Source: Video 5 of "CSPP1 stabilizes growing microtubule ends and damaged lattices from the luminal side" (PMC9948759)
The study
The authors ask how CSPP1, a protein mutated in the ciliopathy Joubert syndrome, acts on microtubules, using purified proteins and cultured cells.

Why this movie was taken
It is the live-cell part of the laser damage experiments. COS-7 cells (monkey kidney line) overexpress GFP-CSPP-L, the long form of CSPP1 (green), and β-tubulin-mCherry, which marks microtubules (magenta). The caption says EB3-mCherry in one place, but its title, the label in the frames and the text say β-tubulin-mCherry. A 355 nm laser was aimed in a thin line across microtubules in the plane just below the nucleus; the strength of damage could vary from one microtubule to another. The moment of the laser pulse is not given. Single panel, spinning disk confocal, both colours recorded together, 2 s per frame, about 100 s in the caption; the printed clock runs from 0 s to 90 s in the usable frames. Scale bar 2 µm. White arrowheads mark the sites chosen by the authors.

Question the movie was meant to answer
After laser illumination, does the GFP-CSPP-L signal on microtubules change, and if so where and when?

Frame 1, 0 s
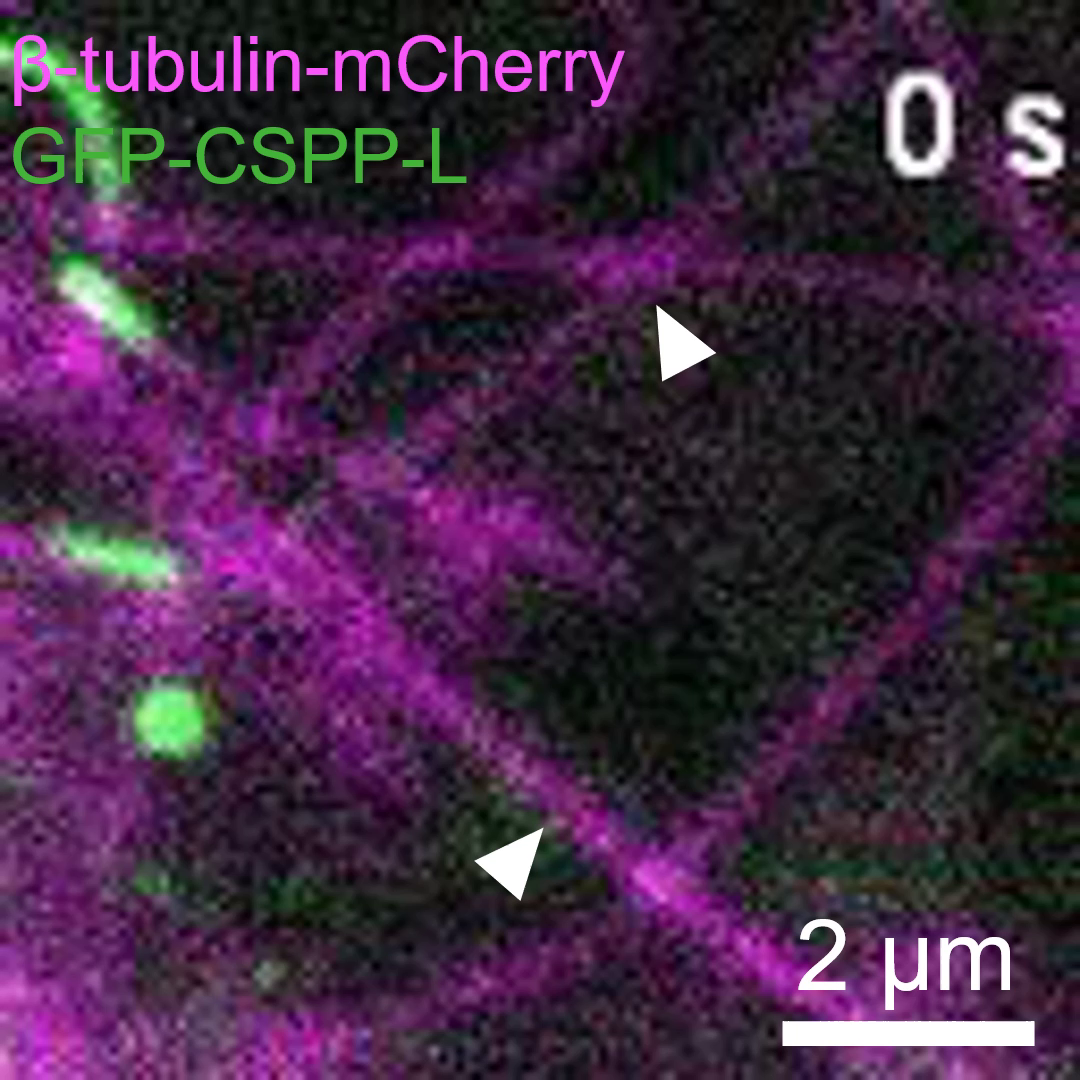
In these COS-7 cells, microtubules are hollow polymers of αβ-tubulin that normally grow and shrink at their ends, while the shaft between stays fairly stable. The shaft can still lose subunits when damaged; in other work, such gaps either break the microtubule or are refilled with free tubulin. CSPP1 is a microtubule-binding protein of centrosomes and cilia, overexpressed here as GFP-CSPP-L. The laser line tests whether it gathers where a shaft is injured, perhaps because damage exposes lattice edges or the lumen, sites an intact wall would hide.

At 0 s the tubulin-labelled microtubules run as long, mostly continuous tracks, crossing and merging into a denser, hazier region on one side; the thicker tracks may be bundles. CSPP-L is already selective: it occupies discrete stretches of roughly 1 µm in and beside that dense region and leaves most of the lattice bare. These stretches could mark microtubule ends or earlier damage; one frame cannot say which. A compact round CSPP-L spot about 0.5 µm wide nearby may be an overexpression cluster.

Both arrowed sites have tubulin but no clear CSPP-L, giving a low baseline. Neither microtubule shows an obvious break, and since the pulse time is unknown, undetected damage may already exist.

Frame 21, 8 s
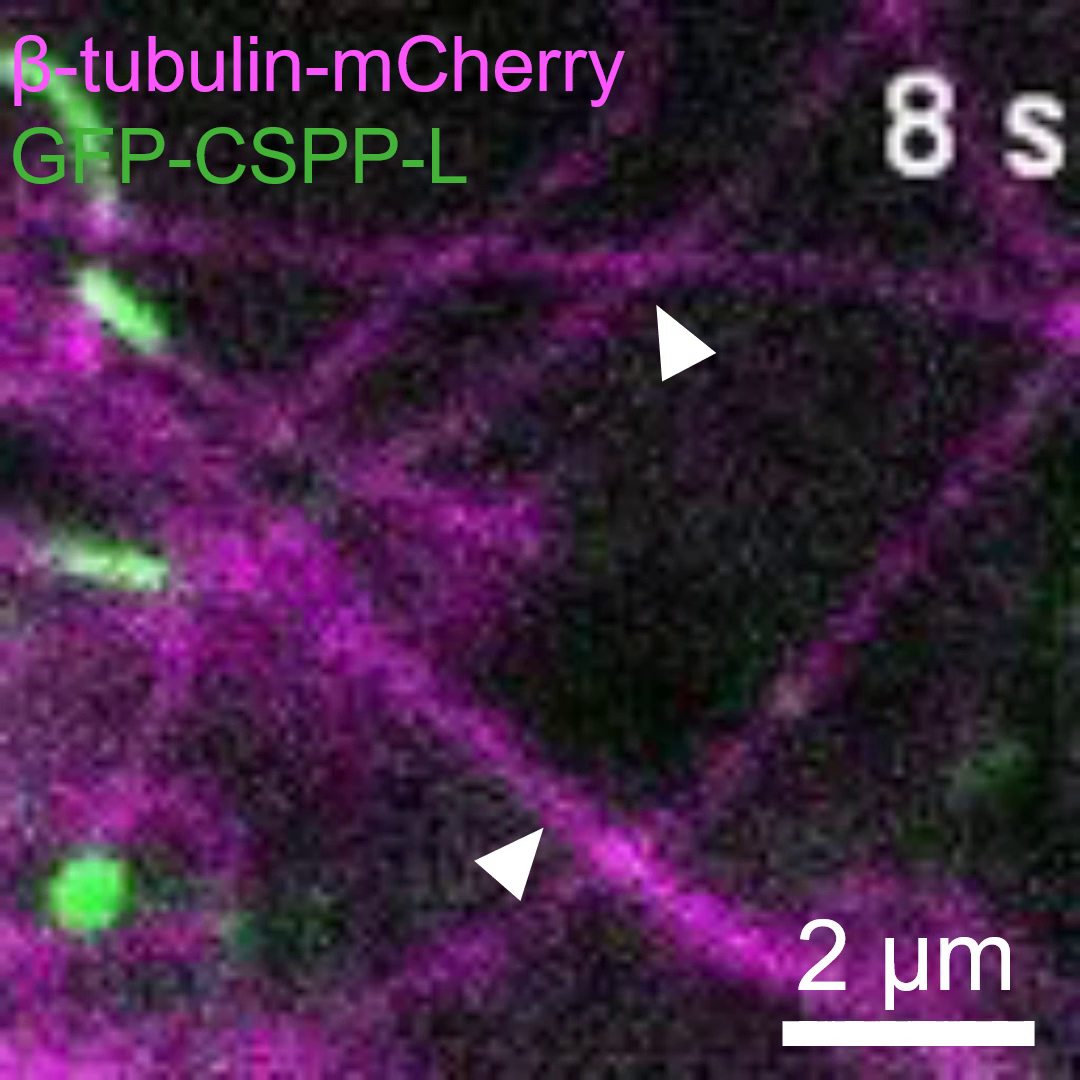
CSPP-L has not yet gathered at either arrowed site, and tubulin still runs through both, so any laser damage there has neither severed the shaft visibly nor recruited the protein by 8 s.

The existing CSPP-L stretches barely lengthen and shift by less than 0.2 µm. In one analysis of a COS cell, growing ends advanced at about 0.06 µm/s on average (PMC3511552), or about 0.5 µm in this time. CSPP-L is therefore probably held on stable lattice or paused ends rather than riding growing tips; in vitro, CSPP1 accumulations do induce pauses (PMC12170345).

The round CSPP-L spot behaves differently: it is nearly still until 2 s, travels about 1.6 µm by 4 s, then almost stops. That burst, at least 0.8 µm/s, suggests a mobile cluster or vesicle-associated body, perhaps pulled by a motor, though cytoplasmic flow or loose diffusion is possible. It is not firmly anchored to the lattice as the stretches seem to be.

On the unarrowed oblique microtubule that joins the lower track just beyond its arrowed site, a faint CSPP-L point appears at 8 s, too weak to call binding.

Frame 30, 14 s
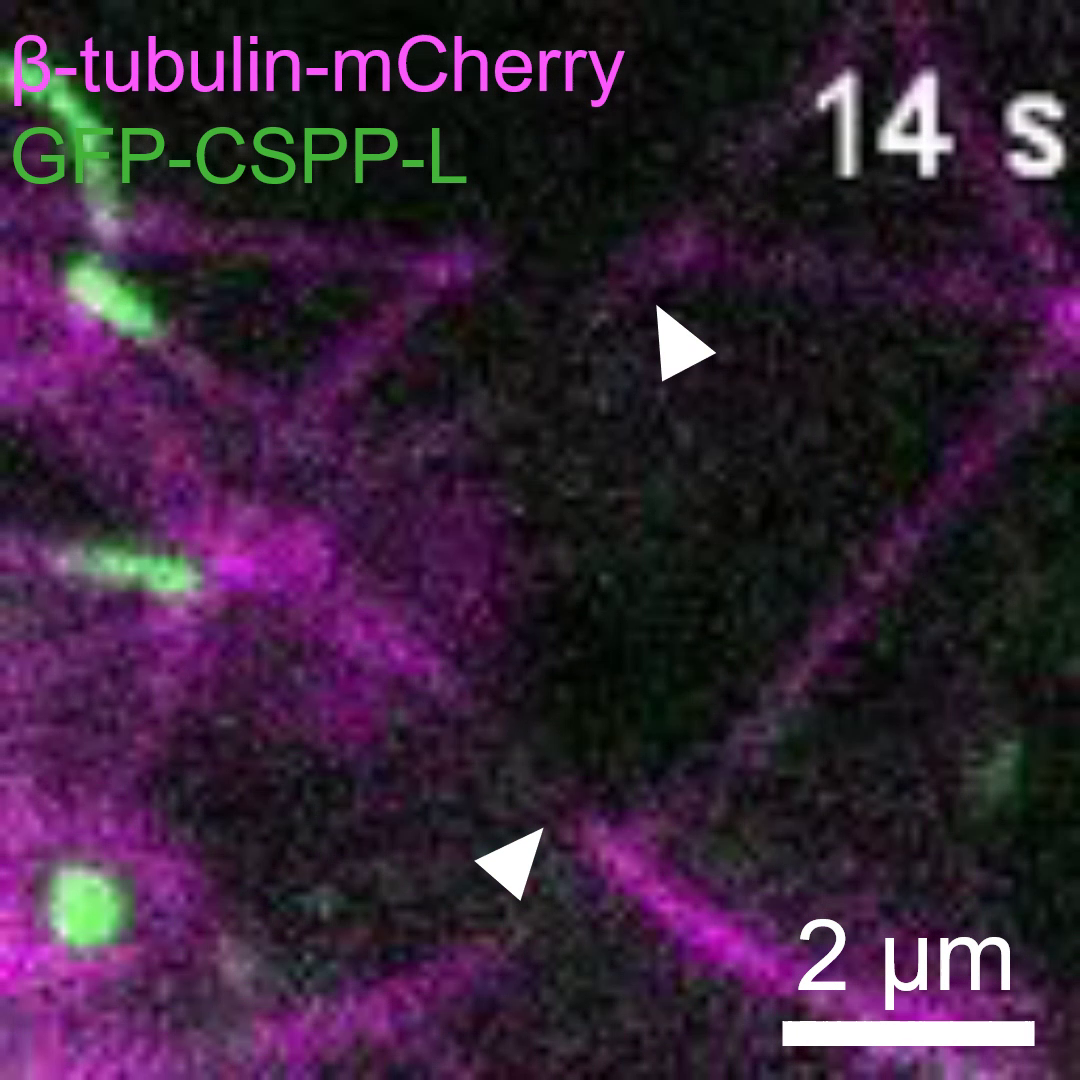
The laser most likely struck between 8 and 10 s: tubulin signal disappears at once from both arrowed tracks, from fainter ones between them and from an unarrowed track just past the lower site, along a single narrow band. Simultaneous loss at aligned places on separate microtubules fits an outside hit, not spontaneous shrinkage. By 14 s the gaps measure about 1.1 µm on the upper track and 1.5 µm on the lower.

Whether the shafts are cut is unresolved. The laser could remove lattice, bleach mCherry on a surviving but damaged wall, or do both. In vitro with tubulin alone, about four in five freshly laser-severed plus ends shrank all the way back to their seeds (PMC7280784). Here the lower near edge withdraws only about 0.4 µm between 10 and 14 s, and the far edge creeps about 0.2 µm the same way, so part of this is sliding. The slow edges and rough alignment favour bleached or partly damaged lattice, or stabilised ends.

CSPP-L has not visibly gathered at either gap by 14 s, so any recruitment is slower than the tubulin loss. Its existing stretches persist; one drifts about 0.2 µm toward the damage, too little to show new binding. The round spot stays nearly in place.

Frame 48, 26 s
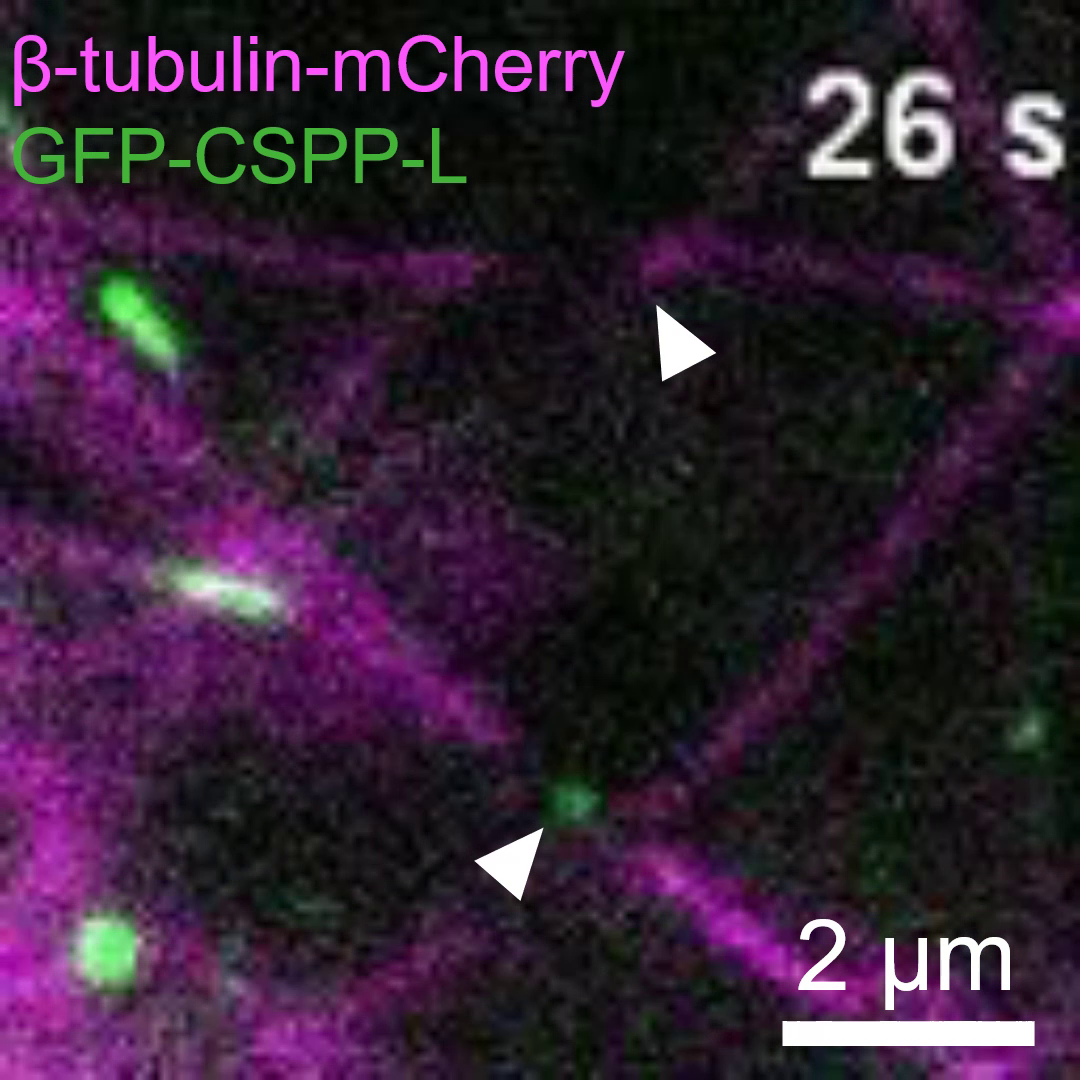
CSPP-L now gathers at the lower arrowed site, inside the tubulin gap. A faint signal appears at about 18 s, is clear by 20-22 s and has become a compact spot by 26 s, with onset roughly 8-10 s after the inferred pulse. Diffusing CSPP-L is probably captured by lattice edges or lumen exposed by the damage, though delivery of a small cluster is possible; in other work CSPP1 binds inside the lumen (PMC12170345). The upper arrowed site stays empty, which fits uneven damage.

At the lower site, both tubulin edges and the older CSPP-L stretch behind them move about 0.4-0.7 µm in the same direction, mostly after 20 s; the new spot follows after 22 s. The gap hardly changes width, and the upper gap stays put, so stage drift is unlikely. The simplest reading is a sliding microtubule whose bleached, damaged wall still connects the two sides, although growth at one edge matched by loss at the other is not excluded. An unarrowed oblique segment that meets the upper track dims along part of its length at 26 s, but it still reached that track at 24 s, so shrinkage is not shown.

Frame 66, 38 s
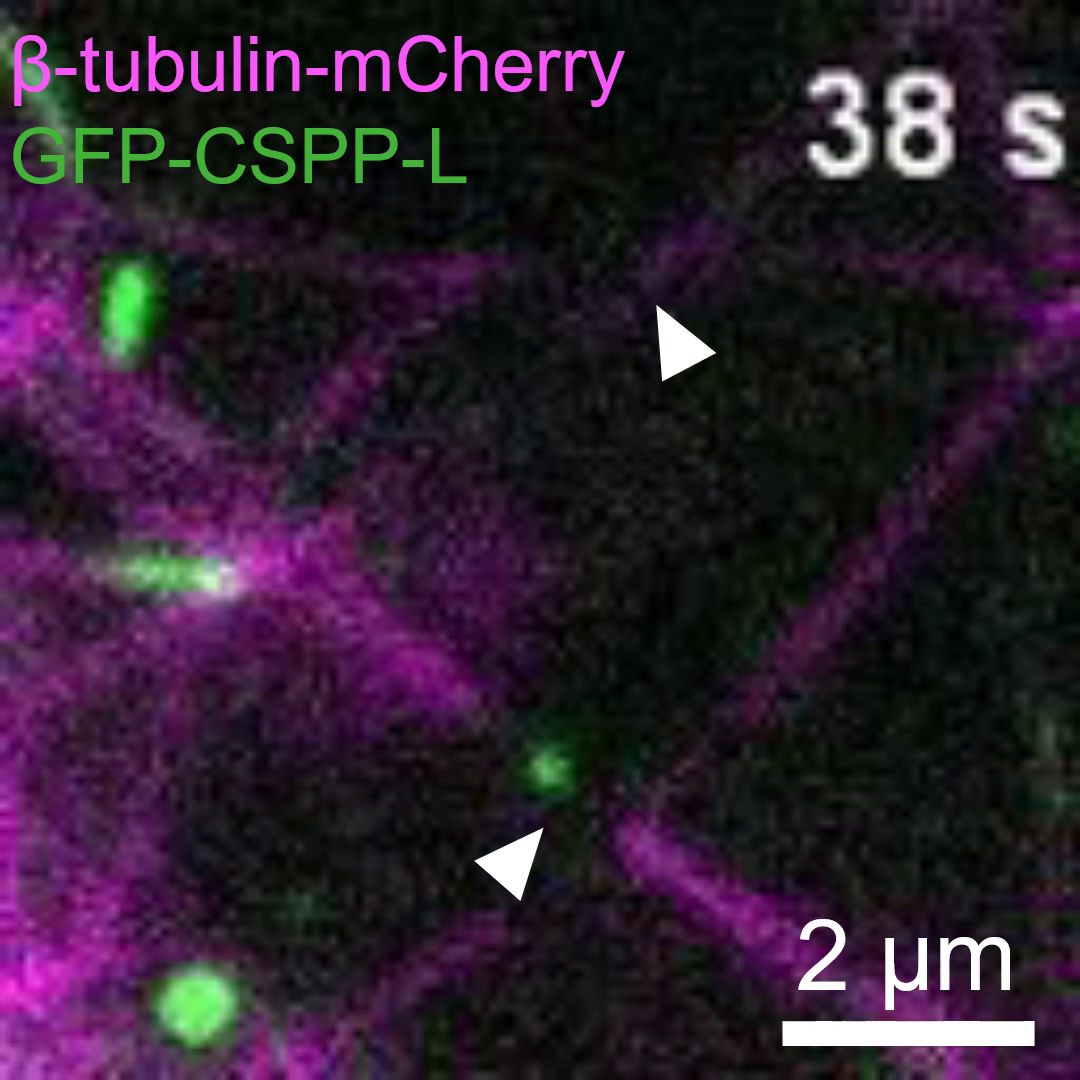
CSPP-L stays at the lower damage site while the structure carrying it reverses its earlier slide. Between 26 and 34 s the spot moves back about 0.6 µm and both tubulin edges about 0.3-0.5 µm, with the older stretch following, then all but the stretch partly return by 36 s. Shared swings in both directions favour a still-connected, damaged shaft being pushed or bent over matched growth and loss at its edges. The spot dims at 32-34 s, then comes back brighter at 36-38 s than at 26-30 s, so CSPP-L may still be adding, although focus may also contribute.

The upper arrowed site remains without CSPP-L. Tubulin on its far side dims over about 1 µm at 36-38 s, while a short piece at the edge of the gap stays visible. Shrinkage from a cut end would remove that piece first, so movement of the track out of focus is more likely.

The CSPP-L stretch nearest the upper track swings by about 60° at 36-38 s and looks shorter, away from any obvious track. It may coat a short, loose microtubule piece and is no longer firmly held. The round cluster moves 0.8 µm by 32 s, then nearly stalls again.

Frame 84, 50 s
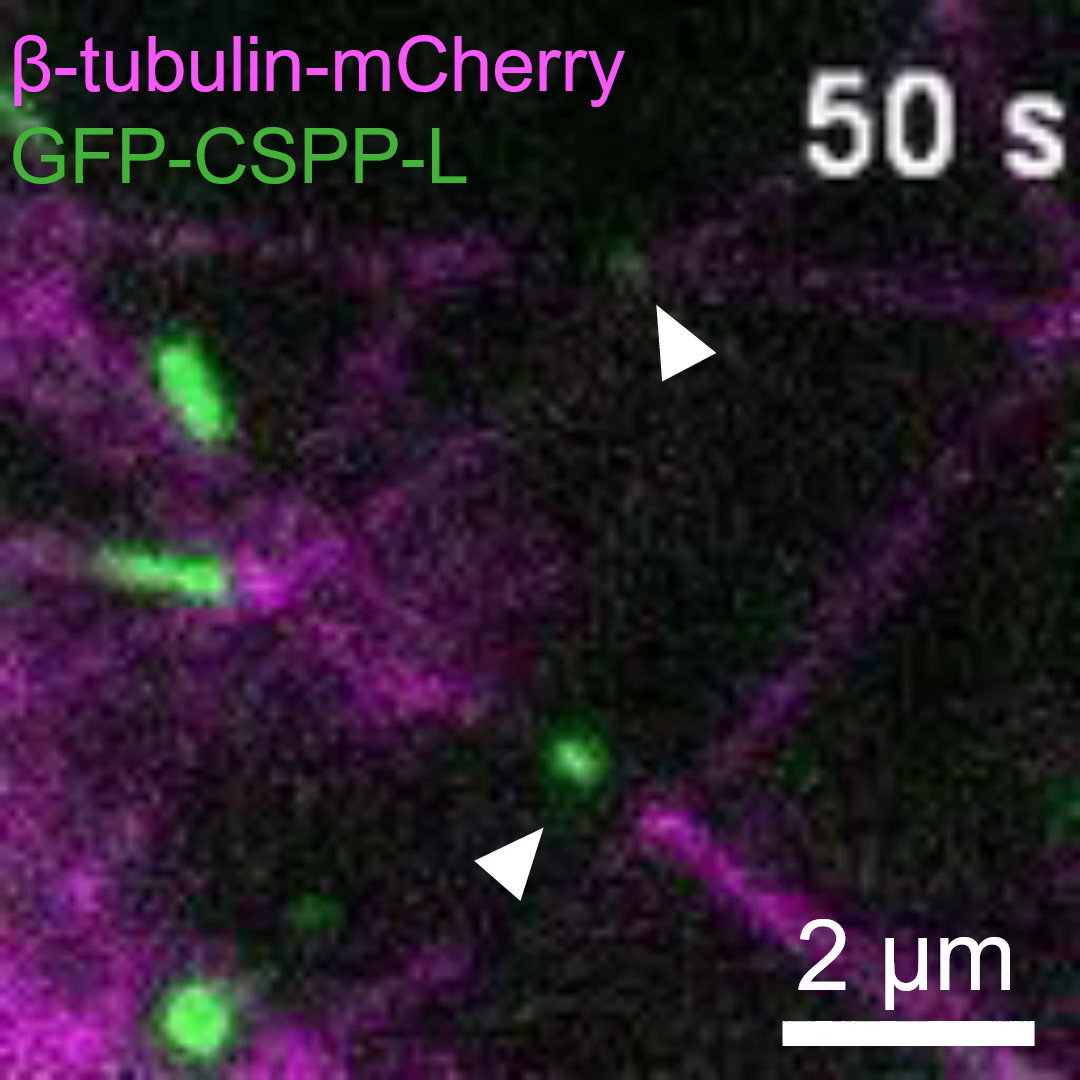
CSPP-L now begins to appear at the upper arrowed site. A hint at 48 s becomes a faint spot in the tubulin gap at 50 s, about 40 s after the inferred pulse, against 8-10 s at the lower site. Weaker damage, or damage that opened slowly into a binding site, could explain the delay, but two dim frames do not yet prove stable binding.

At 40-44 s, tubulin on the far side of this gap brightens again along the stretch that had dimmed. It recovers along its length within a few seconds, as a track returning toward focus would, not as a tip regrowing.

At the lower site, the CSPP-L signal roughly doubles between 44 and 50 s, suggesting further binding. It moves about 0.25 µm with the far tubulin edge, while the near-side tubulin fades and lags, so the spot probably rides on the far segment; continuity across the gap is uncertain.

The loose CSPP-L stretch keeps tilting and travels about 0.8 µm, supporting a short mobile piece.

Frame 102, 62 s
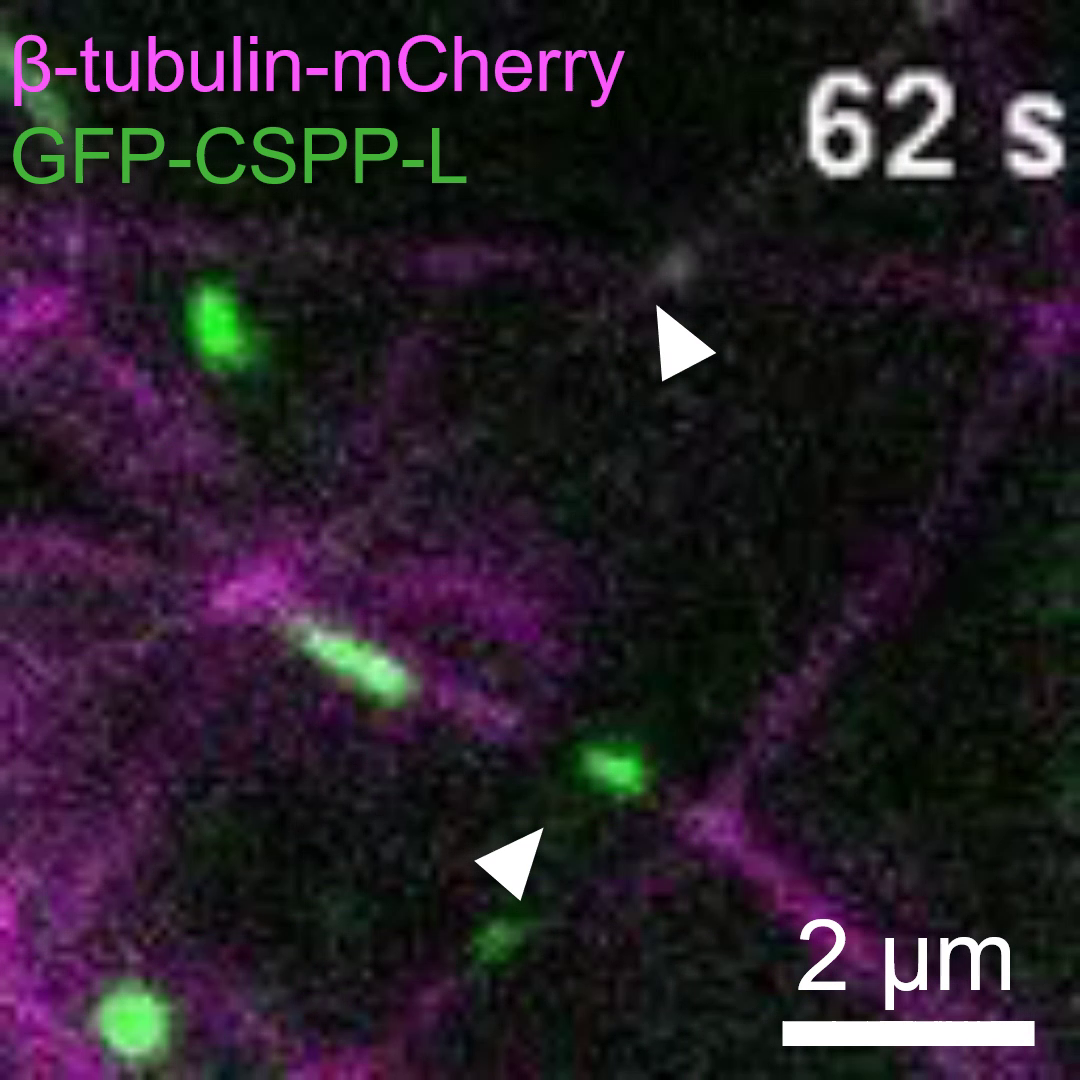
CSPP-L is now firmly held at the lower damage site. Its signal climbs to about 54-58 s, then levels off, and it lengthens along the microtubule axis to about 0.5 µm, as expected if more molecules bind neighbouring lattice until the site fills, though bending or tilting of the shaft could contribute. It moves about 0.3 µm, alongside the far tubulin edge.

CSPP-L also appears abruptly at 62 s on an unarrowed microtubule just past the lower site, in line with both arrowed ones. This track lost tubulin at the inferred pulse. A faint tubulin thread re-emerges there from about 54 s, so the spot may be newly bound or may have come into focus.

At the upper site, the faint CSPP-L spot persists and shifts about 0.4 µm along the track, so I now read it as real, weak binding. From about 56 s it also carries tubulin signal, and faint tubulin enters the gap by 60-62 s. Refilling or sliding of unbleached microtubule into the gap would look similar.

The older CSPP-L stretch behind the lower site advances about 1.6 µm, crossing a tubulin-rich junction with both ends moving together. Roughly 0.14 µm/s at constant length suggests a sliding, CSPP-L-coated microtubule, perhaps motor-driven. Because it outruns the damage spot, one taut shaft joining them is unlikely, unless it buckled.

